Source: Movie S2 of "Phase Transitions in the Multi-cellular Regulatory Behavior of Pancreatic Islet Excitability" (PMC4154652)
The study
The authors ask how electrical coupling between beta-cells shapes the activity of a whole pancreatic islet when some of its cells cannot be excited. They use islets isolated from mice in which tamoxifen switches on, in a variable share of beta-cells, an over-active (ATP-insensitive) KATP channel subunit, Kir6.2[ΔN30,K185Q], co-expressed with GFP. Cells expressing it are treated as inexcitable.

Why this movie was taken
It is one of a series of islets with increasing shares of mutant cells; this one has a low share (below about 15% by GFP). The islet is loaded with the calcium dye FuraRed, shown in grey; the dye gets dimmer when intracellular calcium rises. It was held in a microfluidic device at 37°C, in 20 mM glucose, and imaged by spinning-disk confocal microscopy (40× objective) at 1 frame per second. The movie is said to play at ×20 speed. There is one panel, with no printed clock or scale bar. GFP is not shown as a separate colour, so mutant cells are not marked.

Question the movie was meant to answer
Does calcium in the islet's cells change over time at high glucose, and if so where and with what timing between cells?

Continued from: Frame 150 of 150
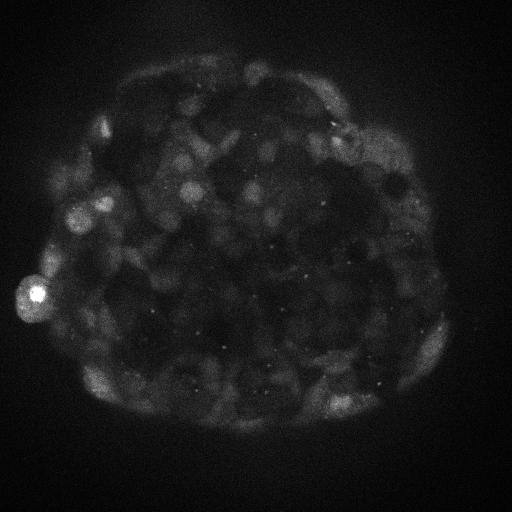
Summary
Beta-cells turn glucose metabolism into calcium entry: rising ATP closes KATP channels, the membrane depolarises and calcium channels open. In islets generally, gap junctions let neighbours do this together. A minority of cells here, unmarked, carry KATP channels that ATP cannot close and should draw current from their neighbours.

Over about 150 seconds, taking one frame per second, the islet's calcium oscillated. The movie opens as calcium falls. Shared rises then bring FuraRed to its lowest near 19, 41, 63, 86 and 125 s, with a shared recovery after each. A rise peaking near 109 s stayed in one part of the islet, and another was starting in the same region at the end. Average signal fell by about 3 to 7% per rise, and by 15 to 25% in the strongest cells. The protruding, probably damaged cell stayed almost level. A one-frame dip at 139 s, equal in cells and background, was an imaging fault.

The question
Yes: calcium changes over time, across most of the islet, with a period of about 22 seconds. In the first four rises, cells on the margin opposite the protruding cell led, and cells on the protruding cell's side and beyond the bright inner group followed about three to five seconds later. This fits a calcium wave carried by gap junctions, as described in other islets (PMC3554663). Near 105 s the leading region fired without recruiting the far cells. Those cells then fired almost together near 122 s, and the former leaders followed. So the low share of mutants did not silence this islet, as expected if a threshold number must be exceeded (PMC5040430). The companion control islet also oscillates, about every 12 seconds, while the islet with a high mutant share shows only steady dye loss. One islet of each kind cannot show that mutants slowed the rhythm. Slow bleaching and drift lie beneath the oscillation, and a small focus contribution is not excluded.

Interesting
The starting region lost its lead once, after its isolated event. It may have been refractory, or the link to the far cells may have failed for a cycle. I am confident of the order, not the cause. In other islets the wave's origin also moves between oscillations (PMC11820133). Imaging GFP in the same plane, then repeating with a gap-junction blocker, would test whether mutants lie across the path.

Some cells did not follow the rhythm. A round bright cell at the edge near the protruding cell dimmed alone by almost 20% for about three seconds near 118 s, and a small group near the margin brightened during the third rise. They could be alpha- or delta-cells, or poorly coupled beta-cells. My confidence that they were out of step is high for the round cell and moderate for the group; for their identity it is low. Hormone staining of the same islet would decide.

The round bright cores in the inner group, probably nuclei, rise and fall with the cycle. Calcium entering the nucleus could explain this, or signal from cytoplasm above and below. My confidence in nuclei is moderate. A nuclear stain and finer optical sections would test it.

